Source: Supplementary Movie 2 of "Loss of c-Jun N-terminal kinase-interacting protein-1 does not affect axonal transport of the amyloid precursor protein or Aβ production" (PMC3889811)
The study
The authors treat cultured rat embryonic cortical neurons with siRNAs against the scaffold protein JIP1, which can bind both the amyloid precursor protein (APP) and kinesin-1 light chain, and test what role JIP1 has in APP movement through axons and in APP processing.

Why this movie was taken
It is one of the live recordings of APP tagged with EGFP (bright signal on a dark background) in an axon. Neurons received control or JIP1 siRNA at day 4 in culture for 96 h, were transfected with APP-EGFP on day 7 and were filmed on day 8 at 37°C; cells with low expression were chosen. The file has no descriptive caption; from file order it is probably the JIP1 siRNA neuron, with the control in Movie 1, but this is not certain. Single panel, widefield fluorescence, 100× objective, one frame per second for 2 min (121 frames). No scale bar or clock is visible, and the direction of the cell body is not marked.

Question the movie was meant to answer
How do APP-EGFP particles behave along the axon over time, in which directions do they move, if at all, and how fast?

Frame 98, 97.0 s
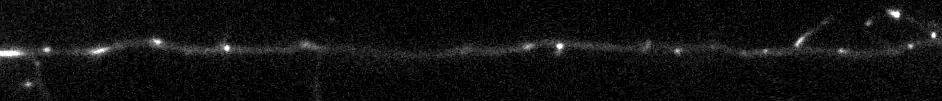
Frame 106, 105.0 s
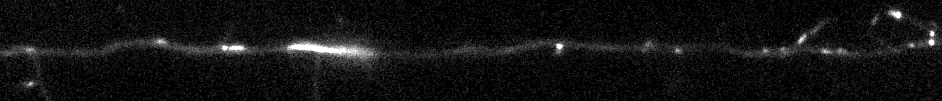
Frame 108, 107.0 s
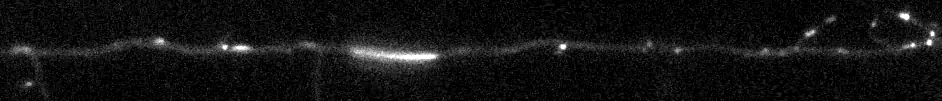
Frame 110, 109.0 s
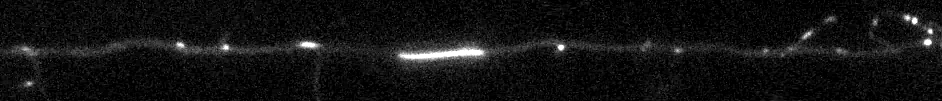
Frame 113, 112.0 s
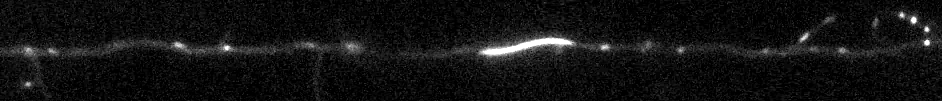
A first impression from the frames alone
The giant tubule slows progressively, then jumps to high speed in one step. Frames: from successive positions, the tubule loses about half its pace between 99 and 109 s, then roughly doubles it from 111 to 114 s before easing again. Its length stays near 9% of the field, with brief lengthening at 112-113 s when the front advances before the rear. A smaller carrier ahead makes no such jump, so a dropped frame is unlikely (notes). Inference: gradual slowing followed by sudden release looks like drag or tethering that builds and then breaks, or motors that detach and re-engage. Lengthening at the onset suggests pulling mainly from the leading end.

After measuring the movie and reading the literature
Giant APP carrier slows threefold, then speeds up
One very long carrier of the Alzheimer's precursor protein slowed about threefold over some ten seconds as it ran along one axon, then regained its starting speed within one second, and the reported stretching at that moment is mostly overlap with a smaller particle.

The cause of this event cannot be tested here: no motor, microtubule or force was recorded, and there is one event in one giant tubule. What can be said is that its speed change is real, while the reported stretching at the burst is not established.

A very long APP-EGFP carrier enters from the left at about t=97 s and crosses the field. Its rear tip moves at 49 px/s, then 32-41 px/s, then 16-24 px/s by t=108-111 s. In the next second it moves 48 px, averages 51 px/s for five seconds and settles near 38 px/s. The front follows the same intervals where it is clean. The slowing is about threefold; whether it is gradual or comes in steps is undecided, because the models tie.

Two trivial causes fail. Small carriers keep modest steps through t=111-112 s, so no frames were lost, and other carriers cross the same stretch at full projected speed, so tilt does not explain the slow phase.

Length at the onset changes from 87 to 90 px. The longer value at t=113 s arises where the front meets the small carrier ahead. Exposure blur may add a few pixels, since small carriers shorten when they stop, but the slope of length on speed has an interval that includes zero. One measurement goes against a rigid unit: at t=111 s a dim shelf trails about 12 px behind the rear, without a smear at the front. A brief rear lag is therefore possible.

After the jump the tubule is back at its starting speed, so this looks like recovery. Of five other carriers followed by hand through x~340-510, three hesitate or halt and two cross freely; an automatic census failed. Movie 1 shows a parked tubule and a crawling small carrier that later run, but no identical jump. The most economical reading is the familiar run, hesitation and run on an unusually long carrier (inference, about 0.7). Its weak points are that the tubule never stops and slows well before that zone. A tether that breaks remains possible for the last few seconds.

The paper reports mean velocities and fluxes, and its kymographs do not show this event; Figures 1 and 2 contain no imaging. The nearest opened work describes burst-and-pause motion of tubular BACE1 carriers; gradual stalling against an artificial tether and pauses at set axonal positions are also known. What remains is one tip-resolved example, of modest interest.

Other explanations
1. Elastic tether that builds and breaks: about 0.12. FOR: gradual-looking slowing, one-step recovery, dim rear shelf in the frame before release. AGAINST: about 400 px of travel during the decline (inferred 35 micron), no recoil, and stepwise slowing fits equally well. A short tether at t=108-111 s only is not excluded.
2. Change in engaged motors or transfer between microtubules without an obstacle: included in the leading explanation; not separable. FOR: abrupt levels 49-37-19-51-38 fit. AGAINST: no direct evidence.
3. Pulling mainly from the leading end: about 0.08. FOR: at t=111 s the front advances 21 px and the rear 15 px at the 160 level, and there is the rear shelf. AGAINST: at the 220 level the steps are 20 and 18 px, then 51 and 48; the large t=113 s value is overlap.
4. Dropped frames: under 0.03.
5. Out-of-plane tilt: about 0.05. The tubule is defocused near x~350-450 at t=105-109 s, but 2 of 2 unhesitating carriers cross at full projected speed and the tubule is slowest after focus recovers.
6. Collision with stationary puncta: about 0.1. It passes puncta near x~230 without a matching slowdown.

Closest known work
NEAREST OPENED: PMC4031619 (passages): BACE1-YFP tubulo-vesicular carriers in hippocampal axons show bursts of rapid movement alternating with brief pauses. Same: tubular axonal carriers with saltatory motion. Differs: other protein, slower, no within-run trace of both tips of a giant tubule in the passages read.
PMC4674899 (passages): endosomes in axons gradually stall against a laser-induced elastic tether, then recoil. Same: gradual slowing then a sudden event. Differs: dynein, small cargo, backward recoil, artificial tether.
PMC7873188 (passages): synaptic vesicle precursors in C. elegans axons pause at positions that others traverse. Same: position-linked hesitation. Differs: small cargo, full pauses.
PMC9817212 (passages): velocity change points of motor-driven quantum dots in vitro.
PMC12937800: listing only.
Older APP tubule papers were searched for and not found in the open collection, so they were not compared.
LEFT AS NEW: one tip-resolved example in a giant APP tubule; no new mechanism.

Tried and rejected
Frame timing (other carriers as clocks); axon tilt (carriers through the same region); real elongation at 112-113 s (tips at several levels and overlap with the small carrier). Smooth against stepped decline: undecided. Exposure blur as the cause of length change: suggested, but the slope interval includes zero. Automatic census of pauses: failed, because tracks were chained across puncta and duplicated, so not used. Front values at t=101, 102, 113 s and lengths at t=104-107 s were left out because the tubule merges with puncta or is defocused. Total brightness not used: saturated.

